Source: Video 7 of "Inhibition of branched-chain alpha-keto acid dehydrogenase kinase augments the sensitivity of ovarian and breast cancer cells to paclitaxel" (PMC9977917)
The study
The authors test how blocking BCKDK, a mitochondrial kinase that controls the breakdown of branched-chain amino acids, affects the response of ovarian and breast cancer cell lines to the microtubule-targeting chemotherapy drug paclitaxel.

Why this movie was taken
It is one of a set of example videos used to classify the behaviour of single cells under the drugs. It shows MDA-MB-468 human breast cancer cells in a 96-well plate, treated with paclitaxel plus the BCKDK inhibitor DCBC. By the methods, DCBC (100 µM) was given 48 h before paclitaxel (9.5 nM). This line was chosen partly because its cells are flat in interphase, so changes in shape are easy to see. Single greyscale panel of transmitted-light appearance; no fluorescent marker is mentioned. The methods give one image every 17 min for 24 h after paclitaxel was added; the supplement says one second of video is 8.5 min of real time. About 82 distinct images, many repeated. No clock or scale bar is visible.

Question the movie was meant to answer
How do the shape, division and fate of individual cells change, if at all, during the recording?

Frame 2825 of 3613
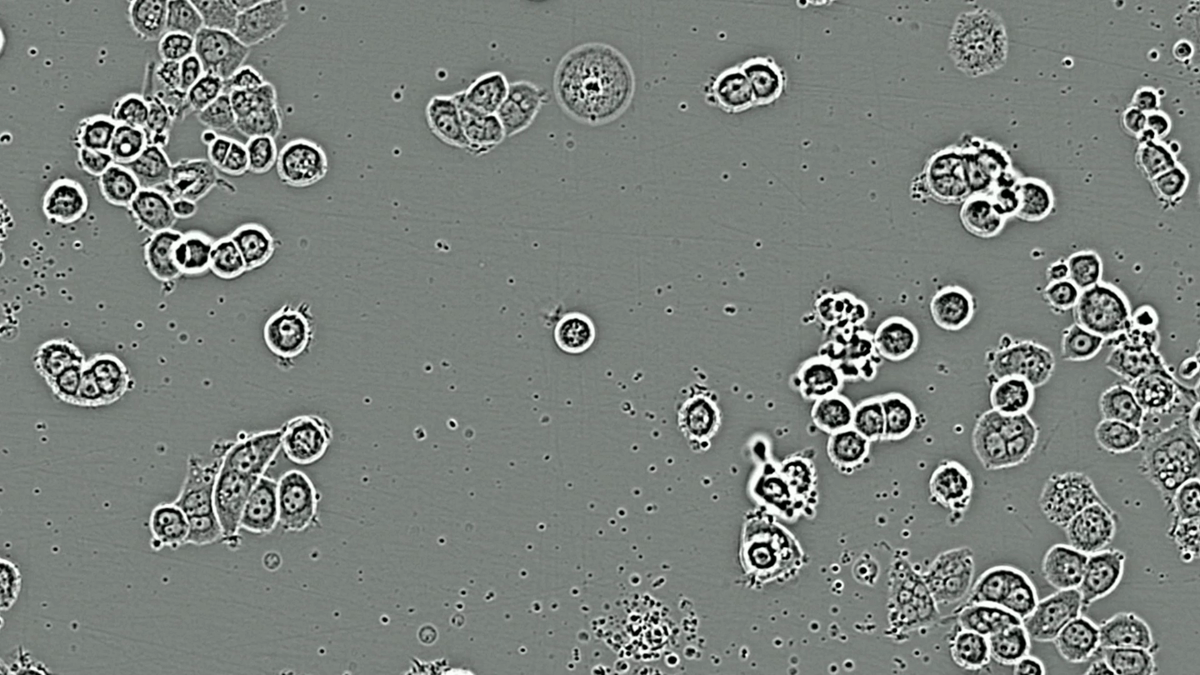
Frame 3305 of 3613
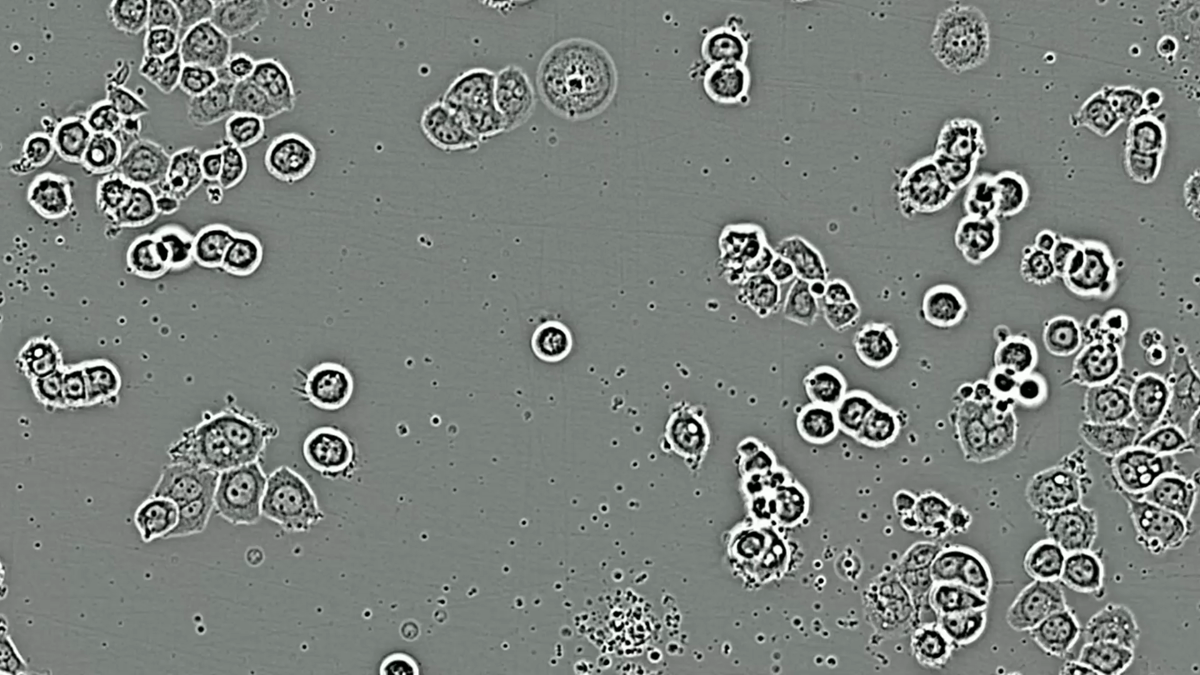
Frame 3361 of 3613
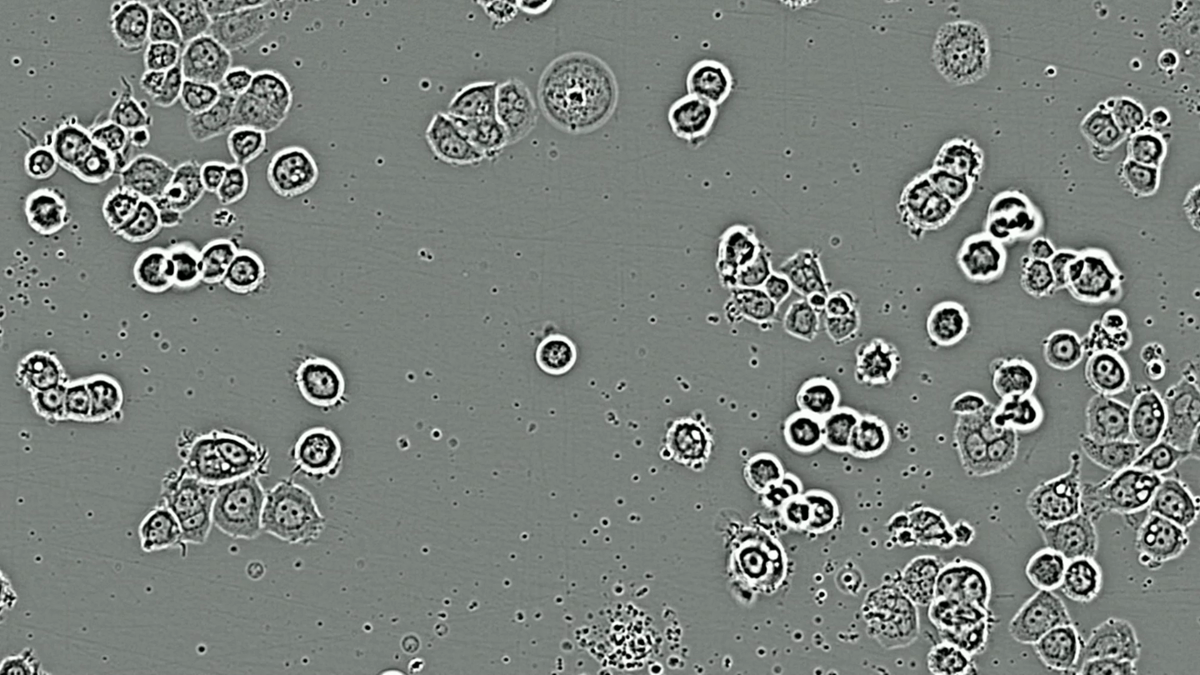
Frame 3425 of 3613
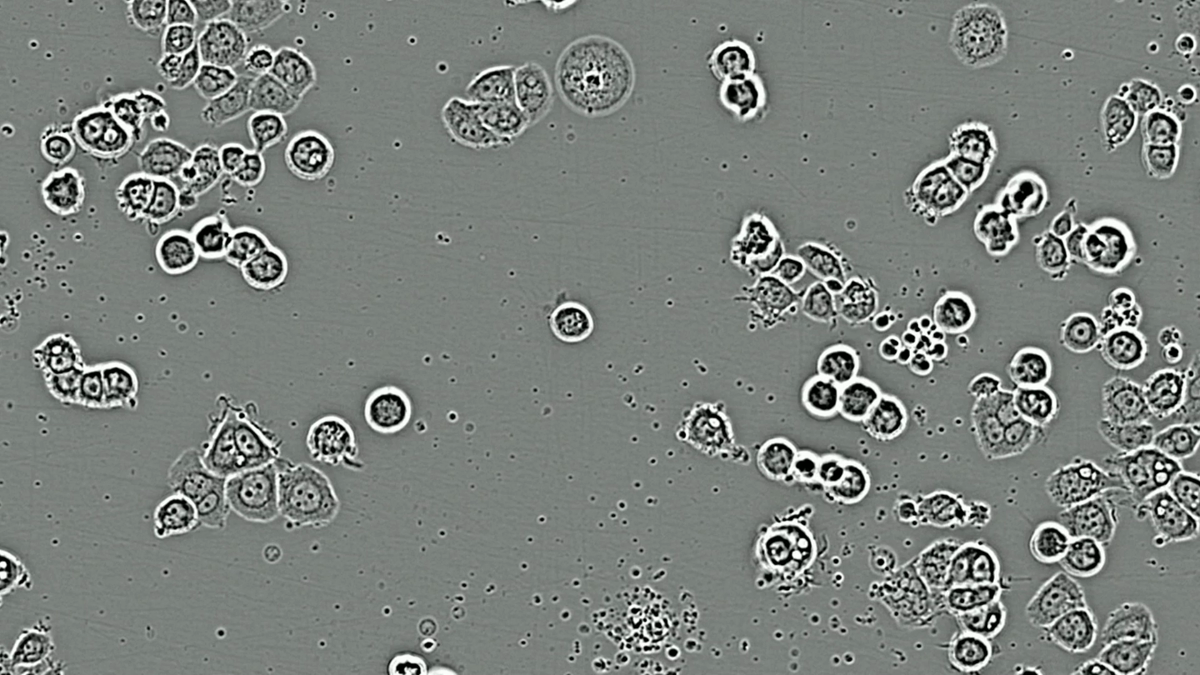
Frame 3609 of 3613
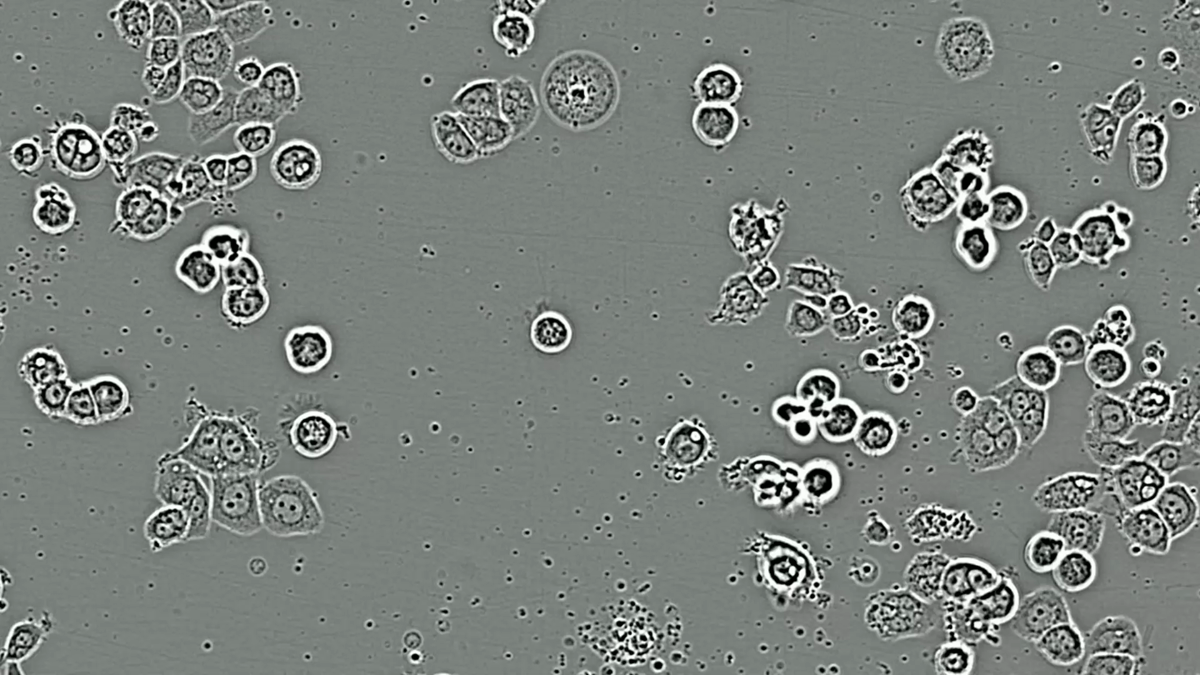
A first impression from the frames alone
A binucleate body appears between attached interphase cells that did not first round up. Seen: around frame 2825 two attached, nucleated cells stretch out, and the border between them is no longer visible. The top body of the island then holds two nuclei through frame 3609, about 3.5 to 4 h. Neither cell rounded for mitosis just before. Established: paclitaxel is expected to give multinucleated cells by slippage or by furrow regression soon after anaphase. Inference: if the border is truly lost hours after both cells flattened, late reopening of an intercellular bridge or real cell-cell fusion would be a different route to polyploidy. A lower-right pair loses its border near frame 2225 and two compact right-hand cells share one outline from the first image step, so this may recur. Overlap or a very thin border could give the same look.

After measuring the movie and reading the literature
Two flat neighbour pairs seem to merge late
In one film of breast cancer cells given paclitaxel and a BCKDK inhibitor, two pairs of flat, neighbouring cells that had stayed visibly separate for hours each lost the visible border between them and looked like one body with two nuclei to the end of the film, perhaps because an unfinished cell division reopened late, though no membrane label proves that the cells joined.

What is missing comes first. Whether the cells really joined, whether they were sisters, and whether the drugs matter cannot be tested here: there is no membrane, lineage or midbody marker and no untreated film. What can be seen is that in 2 of the 3 pairs offered, flat attached cells lose their visible border and then look like one binucleate body.

Paclitaxel usually makes multinucleate cells when a rounded cell slips out of mitosis or starts to divide and draws back. Here neither pair rounded just before. In the lower-left island two bodies with a bright cleft at frame 2780 share one stretched outline in the next image. Their nuclei move from 39-46 to 21-30 pixels apart for the remaining 14 images, about four hours. The partner is probably the same flat neighbour as at the start, about 13 h earlier, but another cell's failed division hides it for a time.

The lower-right pair is cleaner. Its border is complete for about 8 h, partial at 2115, gone at 2178, and not seen again for about 6.5 h. The third pair was compact from the start and is better read as ordinary early reversal.

Could the border merely be invisible? In another movie a flat pair lost its border to the eye and showed it again on contracting. At 3375 the island body contracts with no line between its nuclei (140, against 244-247 at true borders). But at 3438 the same place is as bright as true borders, and so is the lower-right pair at 2780. The weakest-point barrier is more consistent: below control in 11 of 14 and 9 of 11 images, yet one real flat border scored as low. The measurements support merging without proving it.

The likeliest cause, about 55%, is late regression of an unfinished division between sisters. The lower-right pair comes from a chain that looks freshly divided, and live mammary cells with chromatin bridges become binucleate 4.6-12 h after anaphase. Fusion of unrelated cells is possible; paclitaxel promotes it in ovarian cells. The link to lowered Aurora activity is inference.

The source paper describes reversed cytokinesis after rounding, 2 of 100 cells in the matching fate map, with no class for merging flat cells. The S7 plots and Fig. 5 were not viewed as images. No clear repeat was found in four sampled movies. This is a new instance of a known kind, and no drug effect is claimed.

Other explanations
1. Border present but too thin to see, or overlap: about 25% for A-X, about 15% for the lower-right pair. For: in MOESM11 a flat pair lost its visible line at 679-799 and showed it strongly at 919-999; a real flat border scored a barrier of 129; the A-X ridge at 3438 and the lower-right ridge at 2780 are as bright as or brighter than true borders. Against: at 3375 the body contracts with no line between the nuclei; nuclei come closer by about 10 px or more in both pairs; no second outline is seen.

2. True fusion of non-sister interphase cells: about 15%. For: X and A may be unrelated; paclitaxel-promoted fusion is reported in ovarian cancer cells. Against: nothing tests lineage here, and both pairs were long-standing neighbours.

3. Ordinary reversed cytokinesis soon after anaphase, or slippage: about 5%. Against: the lower-right border stood about 8 h and no rounding came before either loss. It does explain the right-hand pair.

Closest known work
Nearest, opened: PMC3343085: live mammary epithelial cells with chromatin bridges become binucleate 4.6-12.0 h after anaphase by furrow regression. Same: long-separated daughters become one binucleate cell. Differs: telomere or bleomycin-induced bridges with H2B-GFP, mitosis observed, no paclitaxel or BCKDK inhibitor. What is left as new: only the drug setting and cell line, for 2 pairs, with mechanism untested.
PMC9172076 (opened): paclitaxel raises polyploid giant cell formation in SKOV3 ovarian cells; two-colour nuclei support fusion. Differs: endpoint labels, different line, no tracked border loss.
PMC5192180 (abstract only): Aurora B abscission checkpoint failure gives a binucleate outcome.
PMC4891019 (abstract only): cytokinesis regression after asbestos as main source of multinucleate cells.
PMC9977917 (source paper, passages read): reversed cytokinesis after rounding.

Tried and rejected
Ridge brightness as proof of merging: rejected; A-X was above a true border in 6 of 14 images, and the lower-right pair did not differ from control (p=0.17). Barrier alone: supportive, not decisive, since a real flat border scored 129. Compact right-hand cells: rejected as an interphase merge. MOESM11 pair: rejected as a repeat because its border returned. MOESM13 island: border fades at 1441-1681 but a faint line is still seen at 1741; undecided. Paclitaxel only: a flat pair kept its border in every sampled image to 3997; late images of small clumps were too poor to score. A drug comparison was not attempted: too few cells and no untreated movie.

